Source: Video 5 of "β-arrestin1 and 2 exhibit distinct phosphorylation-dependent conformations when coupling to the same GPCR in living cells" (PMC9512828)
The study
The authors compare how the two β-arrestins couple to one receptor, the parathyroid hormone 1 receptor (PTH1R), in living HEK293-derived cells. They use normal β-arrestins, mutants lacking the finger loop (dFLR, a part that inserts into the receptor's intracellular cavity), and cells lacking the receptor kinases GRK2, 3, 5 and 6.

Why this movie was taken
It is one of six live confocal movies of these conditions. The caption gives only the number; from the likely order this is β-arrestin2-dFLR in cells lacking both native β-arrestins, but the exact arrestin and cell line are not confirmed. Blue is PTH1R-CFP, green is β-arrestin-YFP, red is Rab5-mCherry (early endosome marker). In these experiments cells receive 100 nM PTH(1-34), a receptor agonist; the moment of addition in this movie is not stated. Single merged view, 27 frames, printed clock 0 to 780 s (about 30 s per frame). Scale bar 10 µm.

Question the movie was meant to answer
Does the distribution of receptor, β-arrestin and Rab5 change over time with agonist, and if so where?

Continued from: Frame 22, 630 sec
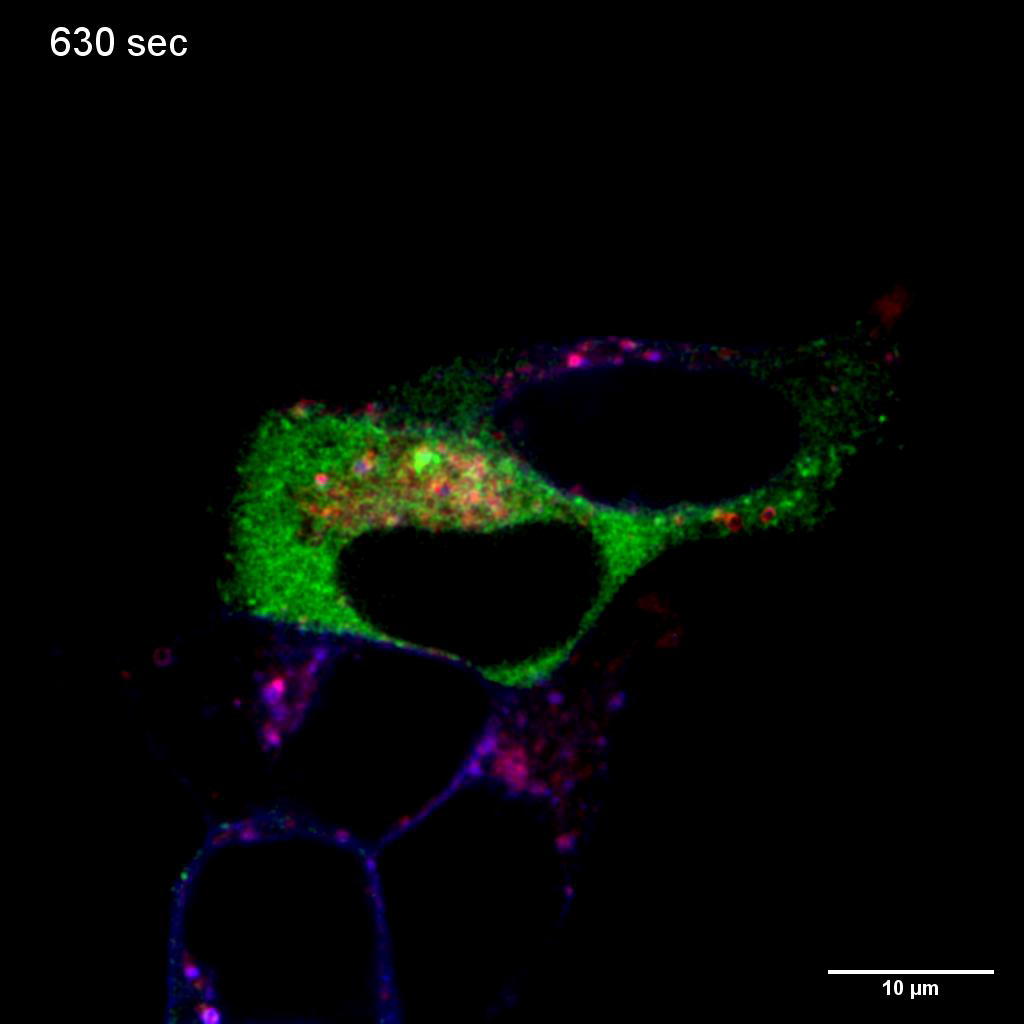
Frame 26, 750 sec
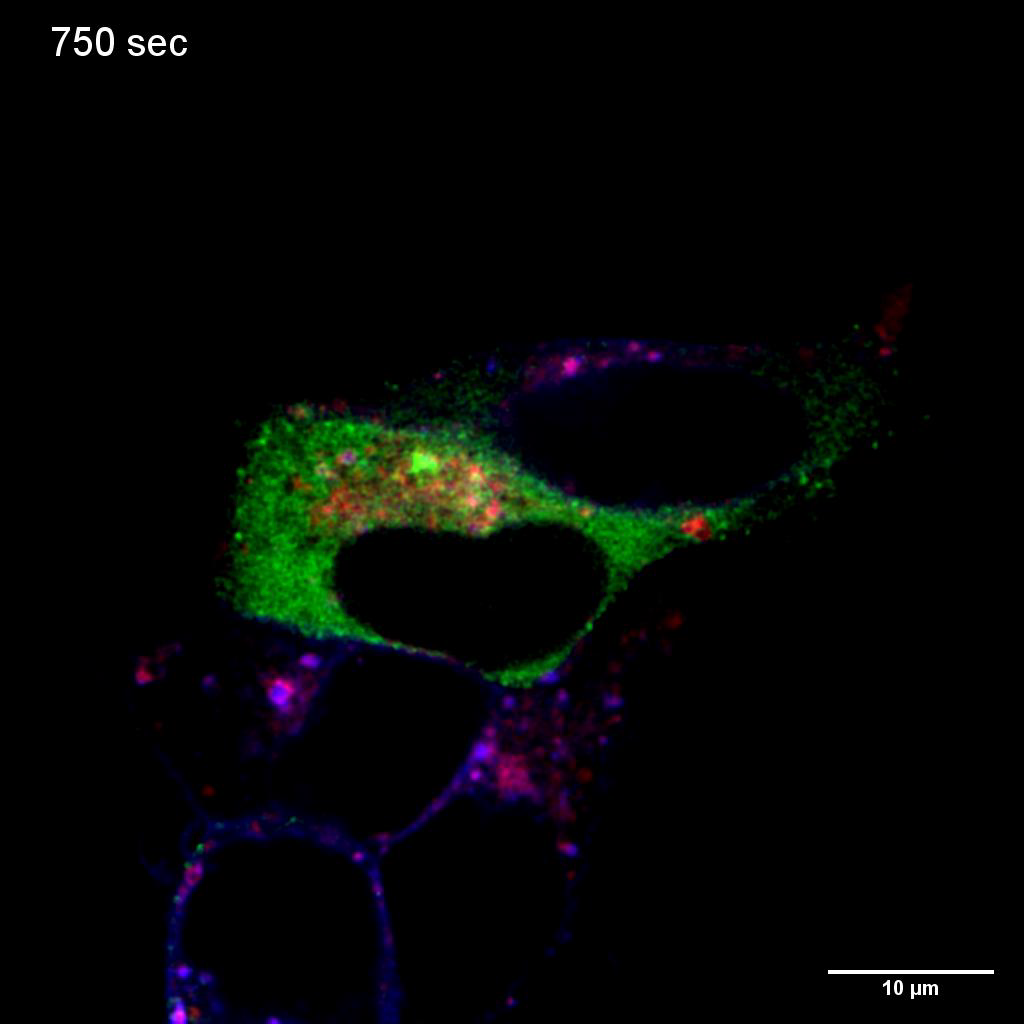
Rab5 endosomes consolidate over these two minutes, while β-arrestin still shows no clear entry into them. The Rab5 rings beneath the upper cell gather by 660 s into one compact body, which then moves about 1.3 µm along the band toward the brightest cell's body by 750 s. Homotypic fusion or tethering plus motor transport would explain this. Its strong Rab5 signal has no matching arrestin and at most faint PTH1R.

The arrestin-rich band around it narrows and dims, leaving beads along its edge, probably as the thin lamella retracts.

In the lowest cell, PTH1R–Rab5 vesicles gather near the base and along the outer border, where one becomes prominent at 750 s with arrestin beads on the adjacent membrane but not on the vesicle. Arrestin spots on that border are weakest around 690–720 s and return by 750 s, so surface recruitment is renewed or comes back into focus rather than simply decaying.

The arrestin-poor left neighbour again shows a prominent vesicle with PTH1R surrounded by Rab5 by 720 s, placing receptor in an early endosome. The perinuclear arrestin body persists in the brightest cell without a clear change.

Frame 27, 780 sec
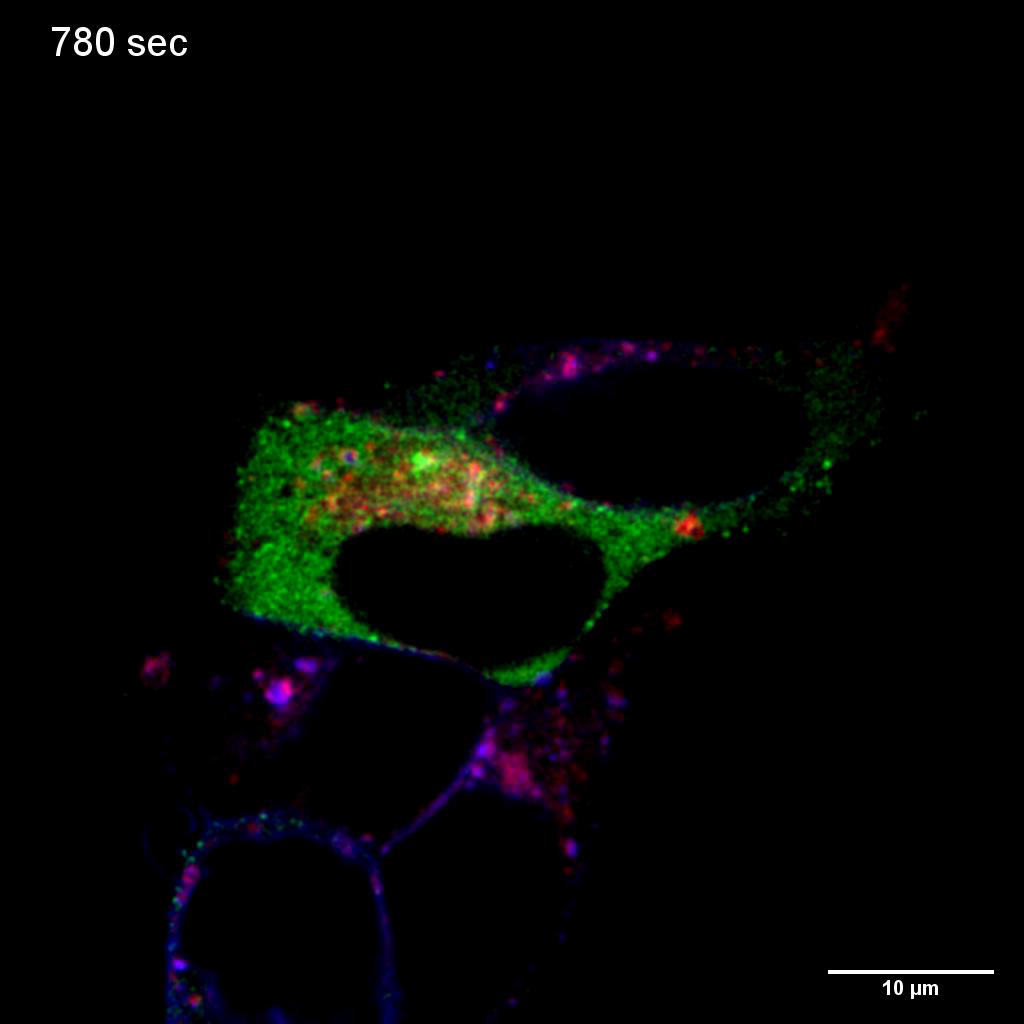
The movie ends with β-arrestin still at the surface and receptor in Rab5 vesicles without it. In the last 30 seconds arrestin spots on the lowest cell's PTH1R-lined upper and outer border become somewhat more prominent, and they flank an elongated PTH1R–Rab5 vesicle that carries no obvious arrestin. Arrestin is therefore still at the membrane about 12 minutes after spots first appeared, although individual sites probably turn over.

In the brightest cell, a vesicle near the perinuclear cluster holds PTH1R within a Rab5 rim but shows no arrestin enrichment above the cytosol; its uptake may predate PTH. In the arrestin-poor left neighbour, PTH1R and Rab5 lie side by side in the prominent vesicle, perhaps as separate domains or touching vesicles. The free borders of both arrestin-poor neighbours keep little PTH1R, whereas the contact between them still carries it.

If this is the finger-loop mutant, the movie fits surface recruitment without stable arrestin travel into endosomes, while receptor can still enter. Arrestin too weak to see, or hidden by dense cytosol, remains possible.

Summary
PTH1R is a membrane receptor. In other work PTH activates it, GRKs phosphorylate its tail, and β-arrestin binds, is needed for uptake and often stays bound in endosomes (PMC10907292). Through 30 s, arrestin mostly fills the cytosol of two strong expressers, while PTH1R lines borders and occupies some Rab5 vesicles. By 60 s arrestin spots join PTH1R on the faintly expressing lowest cell's border, and beads stud the brightest cell's free edge, consistent with agonist-driven recruitment. The lowest cell's spots strengthen to about 330 s, weaken by 390 s, and return at 750–780 s, so sites probably turn over. PTH1R meanwhile fades from the arrestin-poor cells' free borders, from about 120 s on the left and 240 s on the right, but persists at their mutual contact. In the lowest cell PTH1R–Rab5 vesicles appear from 180 s and multiply from 300 s, without obvious arrestin. Separately, Rab5 rings form in the collapsed ruffle by 570 s and gather into one body by 660 s.

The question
The distribution changes for all three. β-Arrestin gathers in membrane puncta between 30 and 60 s and remains there at 780 s. Receptor probably moves from free membrane to Rab5 endosomes: PTH1R on the neighbours' free borders falls by about three quarters or more from 90 to 780 s, against about a fifth at their contact, and shared PTH1R–Rab5 area in the lowest cell goes from none (to 150 s) to 1–2 µm² in many later frames. Arrestin does not visibly follow. Supplementary Movies 1 and 4 show what following looks like: vesicles rich in both arrestin and receptor by 270 s. Movies 1, 2 and 4 also show recruitment between 0 and 60 s, so PTH was probably present early here. Dense cytosolic arrestin in the strong expressers, bleaching and focus drift still limit this reading. The arrestin's identity is unconfirmed, so assigning the difference to the finger loop remains an inference.

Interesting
1. Receptor leaves free borders and occupies Rab5 endosomes in cells with little visible arrestin, yet stays at one cell contact. This could be arrestin-independent uptake, known for a related receptor, VIPR1 (PMC10907292), or uptake using arrestin too dim to see, with poor PTH access at contacts. The uneven loss is fairly certain; its cause is not. Surface-labelled receptor, with and without PTH, in volumes from confirmed arrestin-null cells would test this.

2. A compact arrestin body sits beside the brightest cell's nucleus from the first frame to the last. It excludes PTH1R and Rab5 at 450–510 s but is partly overlapped by them later. It could be an overexpression aggregate or an unlabelled compartment; being present from the start, it is probably not a product of this response. Photobleaching recovery, compartment markers and lower expression would separate these.

3. Rab5 rings without obvious PTH1R form in the ruffle region (540–570 s), then gather and move 1–2 µm toward the brightest cell (660–780 s). They could be macropinosomes from ruffling, possibly unrelated to receptor uptake. This is a moderate-confidence guess; fluorescent dextran, macropinocytosis inhibitors and vehicle controls would test it.

